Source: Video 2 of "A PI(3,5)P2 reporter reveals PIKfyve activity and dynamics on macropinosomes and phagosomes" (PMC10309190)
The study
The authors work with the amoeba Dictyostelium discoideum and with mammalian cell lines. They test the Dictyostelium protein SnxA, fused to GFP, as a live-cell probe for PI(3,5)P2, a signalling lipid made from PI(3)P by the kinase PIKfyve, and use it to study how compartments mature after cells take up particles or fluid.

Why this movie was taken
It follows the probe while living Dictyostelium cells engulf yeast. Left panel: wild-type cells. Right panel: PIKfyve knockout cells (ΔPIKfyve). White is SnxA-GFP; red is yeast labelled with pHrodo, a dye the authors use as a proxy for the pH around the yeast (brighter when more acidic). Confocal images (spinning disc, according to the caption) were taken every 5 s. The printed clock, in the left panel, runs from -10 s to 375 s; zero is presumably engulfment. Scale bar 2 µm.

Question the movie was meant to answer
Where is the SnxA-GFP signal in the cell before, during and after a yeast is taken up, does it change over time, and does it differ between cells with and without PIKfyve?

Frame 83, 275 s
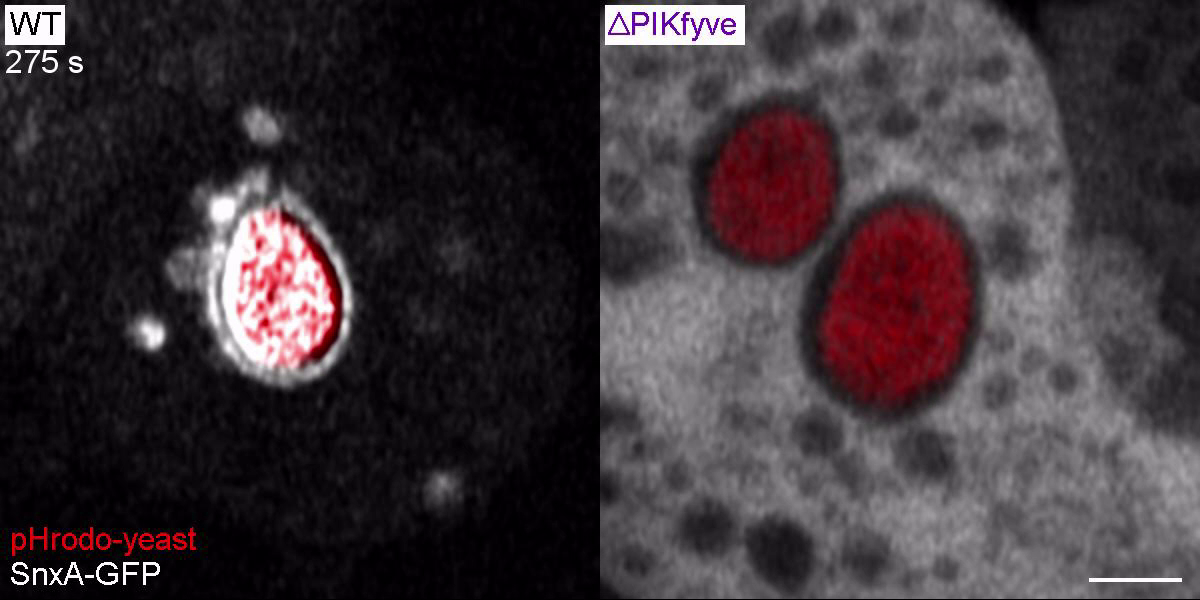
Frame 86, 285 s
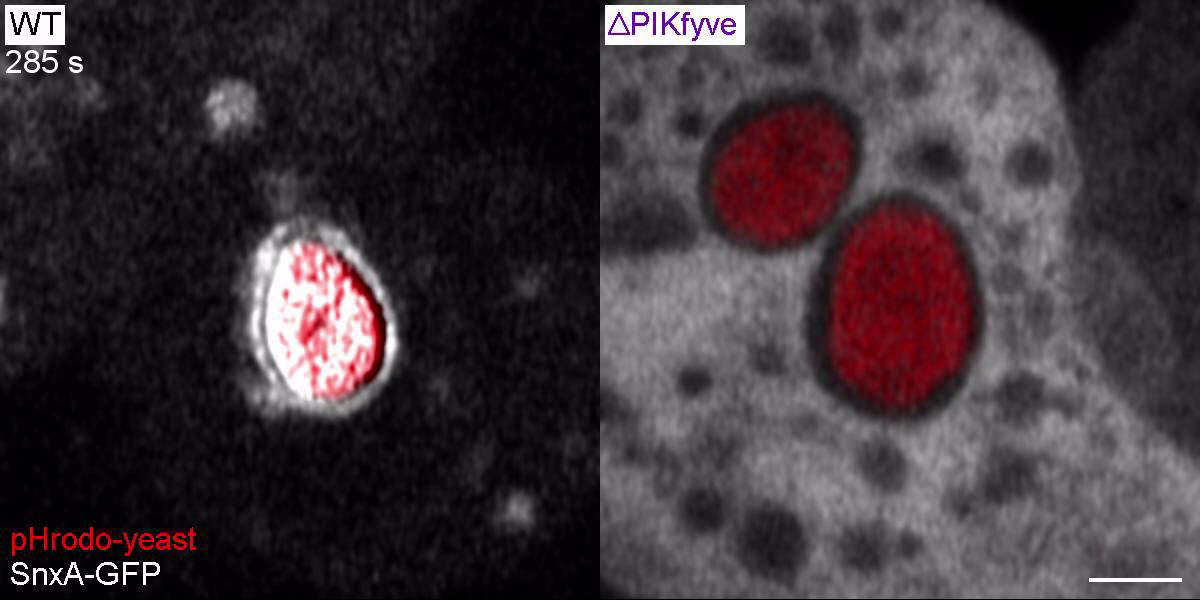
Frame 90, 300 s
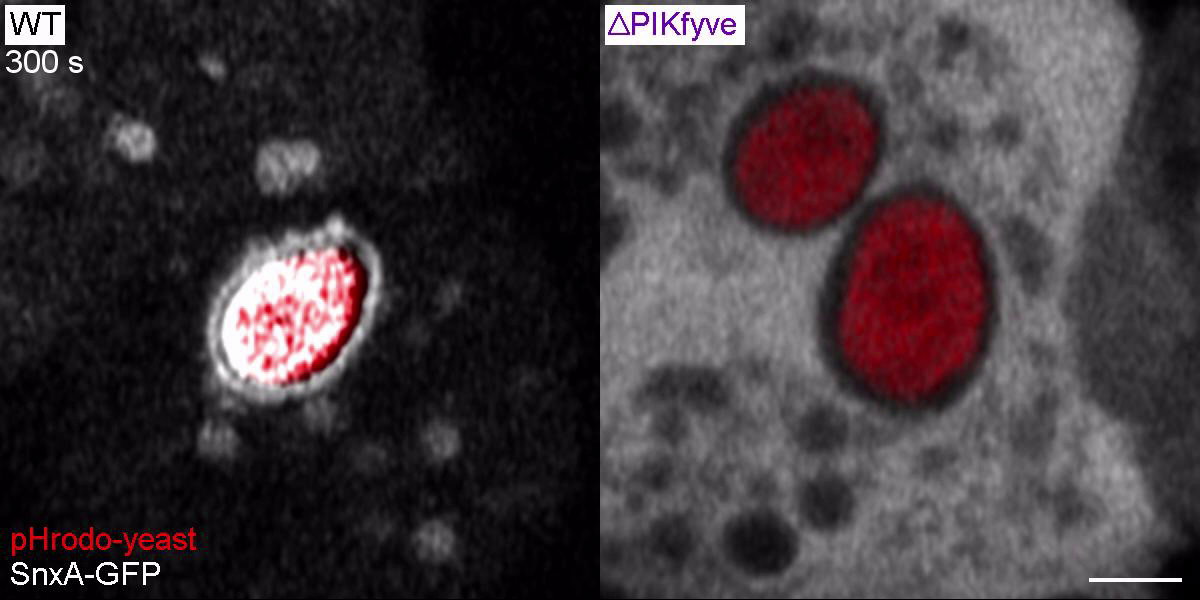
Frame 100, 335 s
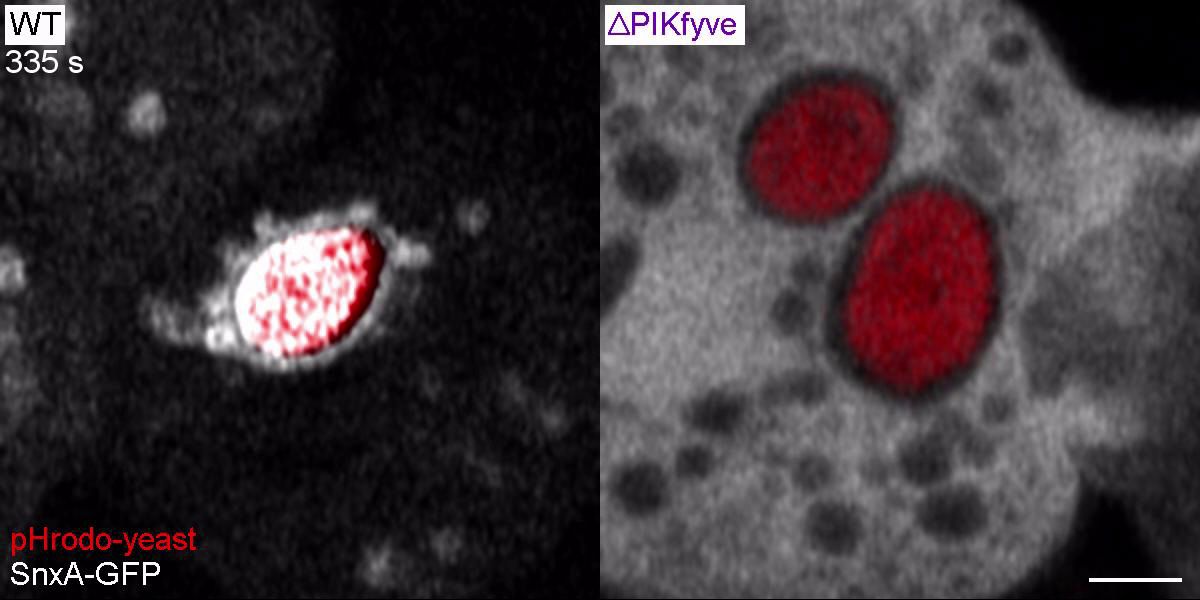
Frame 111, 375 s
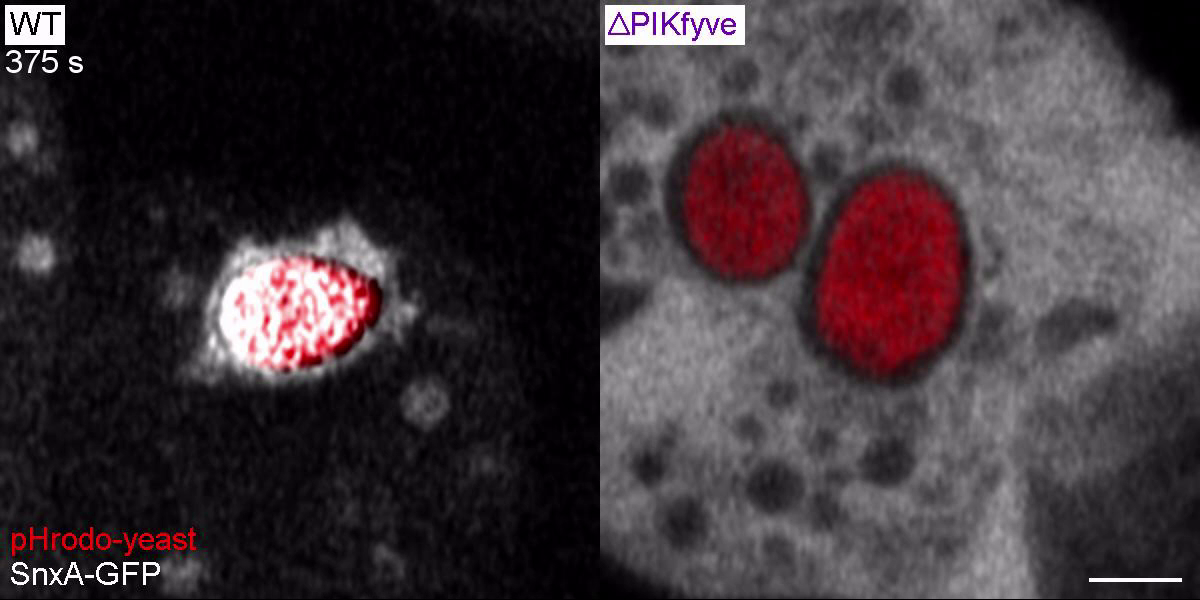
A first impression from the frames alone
The phagosome becomes studded with knobs while its own coat fades. Seen: several small probe-positive knobs and a beaded tail decorate the phagosome at 335 s, and knobs still surround it at 350-360 s, while the rim between them weakens. Known: maturing phagosomes both receive vesicles and retrieve membrane. Inference: late knobs could be outgoing buds sorting PI(3,5)P2 away from the limiting membrane, or incoming endosomes whose fusion has stalled as the lipid falls. Bleaching and tilt could cause part of the fade.

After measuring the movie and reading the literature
Vesicles gather again as one phagosome's coat dims
In one filmed amoeba, the lipid-probe coat around a swallowed yeast dims by roughly a quarter to two fifths while small probe-bearing bumps gather on it again; whether they arrive or leave was not tested, but arriving vesicles, already known, fit best.

The tests that would show which way the knobs travel (dextran-loaded endosomes, fast 3D, retrieval markers) cannot be run on these movies. The average of 51 phagosomes in the source paper shows no fade to 360 s (Fig 4E). What follows is one phagosome.

A swallowed yeast in Dictyostelium sits in a phagosome whose membrane gains the PI(3,5)P2 probe SnxA-GFP within minutes. The first reader saw, late in the movie, a weakening coat studded with knobs. Both parts are there. The rim falls from 160.5 ± 14.0 grey levels at 205-250 s to 98.1 ± 13.2 at 335-375 s, or 39%; a second method gives 33% on the right and 24% on the left, where it is flat after 305 s. Attached probe-positive area outside the phagosome body rises in 4 of 4 settings, for example 0.82 to 1.30 µm2, and pieces per image from about 3 to 6. An earlier, rougher count showed no clear rise (p=0.19). Knobs were also plentiful before 200 s, so this is a return after a lull.

Artefact explains part at most. The picture shifts at 355 s, but the rim is already down to 110 before then, while body area and outer-knob brightness hold steady. On pre-shift images alone the area rise holds in 3 of 4 settings. Signal in the yeast distorts nearby values, so the size of the fade is uncertain.

Are the knobs arriving or leaving? Several are small rings, and a vesicle lay on the side of the tail 5 s before it. But rings attached at 355 s are followed by free vesicles nearby at 360-365 s, and I followed none without a gap.

The combination repeats in 0 of 2 testable movies. In Video 4 vesicles attach while the rim rises. In Video 3 the rim-to-cytosol ratio falls from 2.30 to 1.22 with no visible knobs. So fading and knobs can each occur alone; that does not settle their relation in this cell.

The source paper prints this cell only to 300 s (Fig 4C); Fig S4H plots a comparable fade when 2xPX is co-expressed. The nearest paper, from the same laboratory, shows small SnxA-positive vesicles docking and fusing with phagosomes, many of them dextran-filled macropinosomes, still gathered at 6-8 min (PMC13143211). Docking plus a separate fade is therefore the best explanation, about 60%. Outgoing sorting of the lipid stays possible, at 12-15%. What is left as new is only the late return of vesicles on a dimming rim, seen once.

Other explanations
(1) Outgoing buds carrying PI(3,5)P2 off the rim, about 15%. For: rim falls as beyond-rim area rises (Spearman -0.63); free vesicles beside the phagosome at 360-365 s. Against: Video 3 fades without knobs and Video 4 has knobs on a rising rim, so neither needs the other, though this does not exclude buds here; no neck or bud growth was resolved in any image; the follow-up paper says that clustered vesicles, in a passage about very early SnxA-free fusions, do not match WASH/retromer dynamics, only indirect. (2) Incoming vesicles whose fusion stalls as lipid falls, about 10%. For: dimming begins (305 s) before the main gathering (335 s). Against: nothing measured on fusion either way. (3) Mostly focus, tilt, bleaching or processing, about 15%. For: image shift at 355 s (background about 15.8 to 10.3); free-vesicle peaks tend to be lower late; white signal in the yeast climbs and a black crescent lies next to the measured rim; the less affected left rim falls least and is flat after 305 s. Against: most fading precedes 355 s, body area and outer-knob brightness are steady, and nearby cytosol is about flat (14.1 at 275 s, 13.5 at 365 s).

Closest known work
Nearest: PMC13143211 (J Cell Sci 2026, opened in passages; figures not seen). Same: lab, probe, yeast phagosomes; SnxA vesicles under 1 µm dock and fuse from about 120 s, many are dextran-labelled macropinosomes, still close at 6-8 min, clustering lost without PIKfyve. Left as new: a lull, then a return of attached vesicles while the rim dims, in one phagosome. PMC2796722 (opened in passages): V-ATPase leaves yeast phagosomes by vesiculation as the rim loses label; similar look, but another protein, hours after uptake, before exocytosis. PMC10309190 (source, opened): probe loss in Fig S4F, H. PMC6382210 and PMC8417116: search hits, not opened.

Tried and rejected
Red-minus-green yeast mask: eroded where white saturates. Fixed-ellipse fit: first run saved nothing, second visibly offset. Fourier outline for knobs: in early images it cut inside the rim, so its early area (2.92 µm2 at 140-200 s) was inflated; replaced by the opening measure (1.19 µm2), which itself absorbs broad knobs and so understates them. Free-vesicle peaks as a bleaching control: too variable. Rim values at 145-175 s: few rays. Video 4 attached-area numbers include neighbouring cells and were not used.

